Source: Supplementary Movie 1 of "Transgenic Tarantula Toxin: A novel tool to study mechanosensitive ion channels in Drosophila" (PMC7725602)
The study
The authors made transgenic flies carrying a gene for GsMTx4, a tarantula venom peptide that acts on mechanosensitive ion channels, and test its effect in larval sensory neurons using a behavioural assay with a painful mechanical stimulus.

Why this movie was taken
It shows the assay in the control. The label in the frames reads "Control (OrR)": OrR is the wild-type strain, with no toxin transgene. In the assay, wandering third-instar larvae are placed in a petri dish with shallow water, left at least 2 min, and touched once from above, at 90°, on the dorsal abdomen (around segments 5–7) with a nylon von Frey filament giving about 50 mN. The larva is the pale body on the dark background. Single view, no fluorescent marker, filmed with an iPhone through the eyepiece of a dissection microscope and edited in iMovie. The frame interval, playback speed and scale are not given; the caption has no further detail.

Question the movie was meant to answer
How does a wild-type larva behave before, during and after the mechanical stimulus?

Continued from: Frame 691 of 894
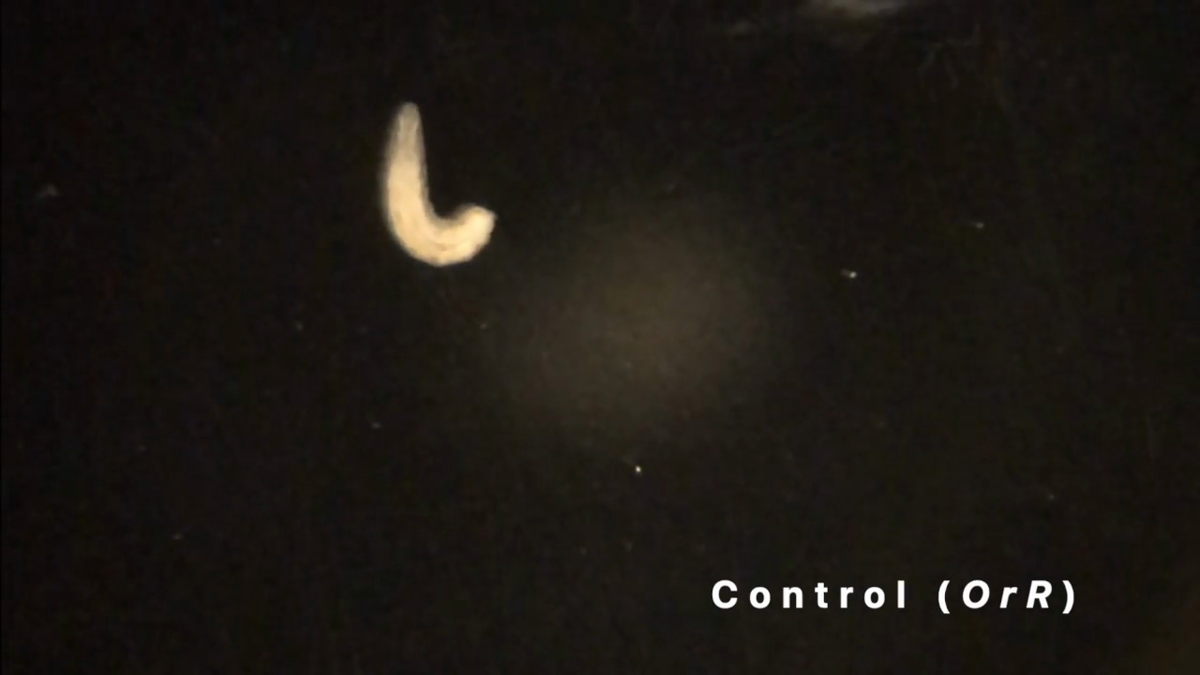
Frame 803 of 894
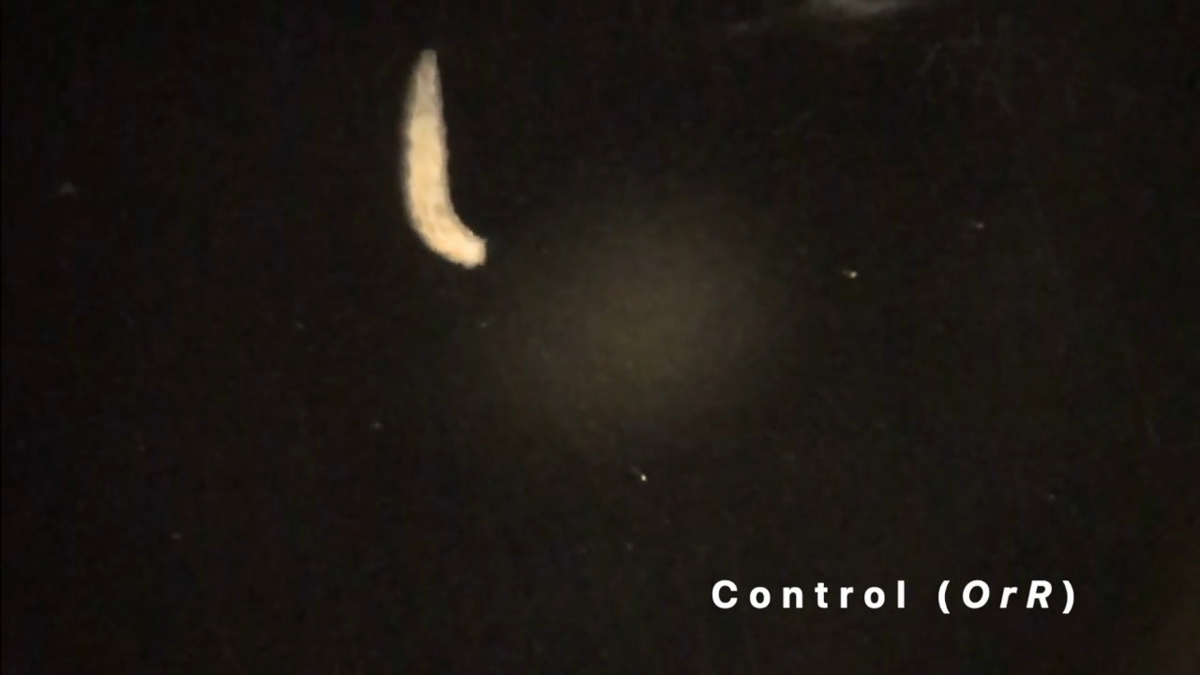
The larva finishes unwinding and stretches into a long, slender, gently curved body, so it now looks close to ordinary exploration or the start of crawling. After a brief inward dip and shortening of the head, the tail half opens until the body is nearly straight. The posterior inner-flank muscles that had kept the hook have therefore probably relaxed too.

Late in the interval it takes what looks like a crawling step. The tail first moves headward by a bit more than half a body width while the body shortens; a thickening passes forward and swells the front by about a quarter; then the head reaches out, the body lengthens and a slight bend returns near the tail. That order fits a peristaltic contraction running from tail to head, although the thickening is faint at mid-body. The tail still ends no farther forward than it began, so the net advance of the head comes from straightening and lengthening.

The strong alternating strokes do not return, which supports waning escape drive or arousal more than a short pause between bouts of flexing. No sideways roll appears.

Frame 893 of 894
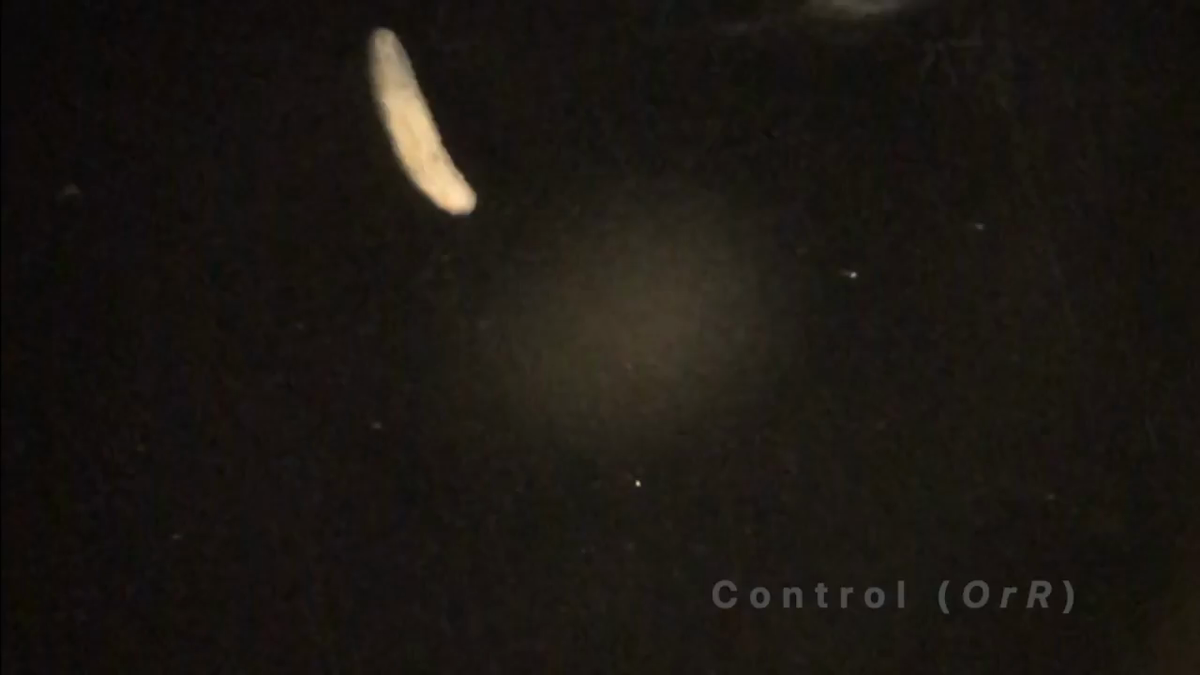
The larva ends the movie in slow, head-first exploration: it draws its head in and flicks it to one side, then the other, then reaches forward and brings its tail up behind. A thickening passes along the body from tail to head before the long forward reach, and the tail's late advance, by about one body width, is followed by another. These look like peristaltic waves, so the larva is probably crawling again, weakly and with poor grip in the water. Most specks stay put, so drift explains little of this gain, though a swing of the tail adds to it. Thoracic muscles on alternate flanks are probably producing the small head casts, while the abdomen stays only gently curved.

With no C-bend or roll returning, escape drive has probably subsided. Across the movie, this wild-type larva bent spontaneously before contact, reversed into a C when pressed, rolled through several turns after release, flexed to both sides and then calmed into crawling. That is the expected escape sequence and fits intact mechanical nociception, but one larva cannot show which channels or neurons were responsible.

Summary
The larva is a fluid-filled tube bent by segmental muscles under nerve-cord control. In other work, harsh touch opens mechanosensitive channels in class IV neurons, whose circuits drive a C-bend and then corkscrew rolling, with contraction travelling around the body (PMC5869015, PMC13615696).

From frame 1 to about 261, this wild-type larva bent, opened and re-bent by itself, probably exploring, with little travel; it once tipped partly onto its side and back (about 53–71). The filament reached its posterior flank around frame 145 and lay across its posterior abdomen by 261. It then indented the body near the tail, and the larva whipped its head to the other side and reversed its bend (about 283–299). The filament lifted off at about 309. The C loosened, and the larva rolled at least about half a turn toward its concave side (about 321–345), coiled tightly, then rolled the other way through between two and a half and three turns (about 361–467). It flexed to both sides with irregular partial turns until about 565, unwound by 691 and was nearly straight by 803. It ended at 893 in slow, head-first exploration with weak crawling waves. Frame numbers cannot be converted to real durations, because playback speed is unknown.

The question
The movie answers this well for one larva. Before the stimulus, it bends and reaches slowly without escaping (frames 1–261). During it, indentation coincides with a fast bend reversal into a C (about 283–309). Afterwards, it rolls repeatedly around its long axis while travelling sideways (321–467), flexes to both sides (467–579), then calms and crawls weakly (691–893).

The rolling is secure: dark structures seen through the cuticle cross the upper surface in one direction and return about every 38 frames, and the body travels the way that surface turns. In the companion movie, a larva expressing the toxin in its class IV neurons keeps the same face up and stays almost in place long after the probe leaves. Exact force and segment remain uncertain, and one larva cannot identify the channels.

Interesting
First, the roll changes direction: toward the concave side at first (321–345), then toward the convex side (361–467). The nerve cord may be able to send the circling contraction either way around the body, and the tight coil between (355) may be the switch point. I am confident of the reversal, but not of its cause. Imaging muscle calcium through such a reversal would test it.

Second, escape decays in steps: regular rolling, flexing to both sides with partial turns (467–579), a slow unwinding, then crawling waves. Controls escaping noxious heat pass through a similar transition before crawling (PMC5869015), though they then crawl fast. Fading drive from Goro neurons while bending circuits stay active could explain it, since silencing Goro in that work left bending without rolling. Confidence is high for the sequence and low for the mechanism. Silencing Goro during this assay, with sham touches as controls, would test it.

Third, a dark patch followed the spiracles (145) and came and went before the touch. It is probably a surface dimple around water-repellent spiracles, so attachment to the surface might affect posture and rolling, as might the slipping that cut travel to about half that of a slip-free roll. Confidence is moderate for the dimple and low for its influence. Side-view filming at different water depths and on agar, with touch held constant, would test it.

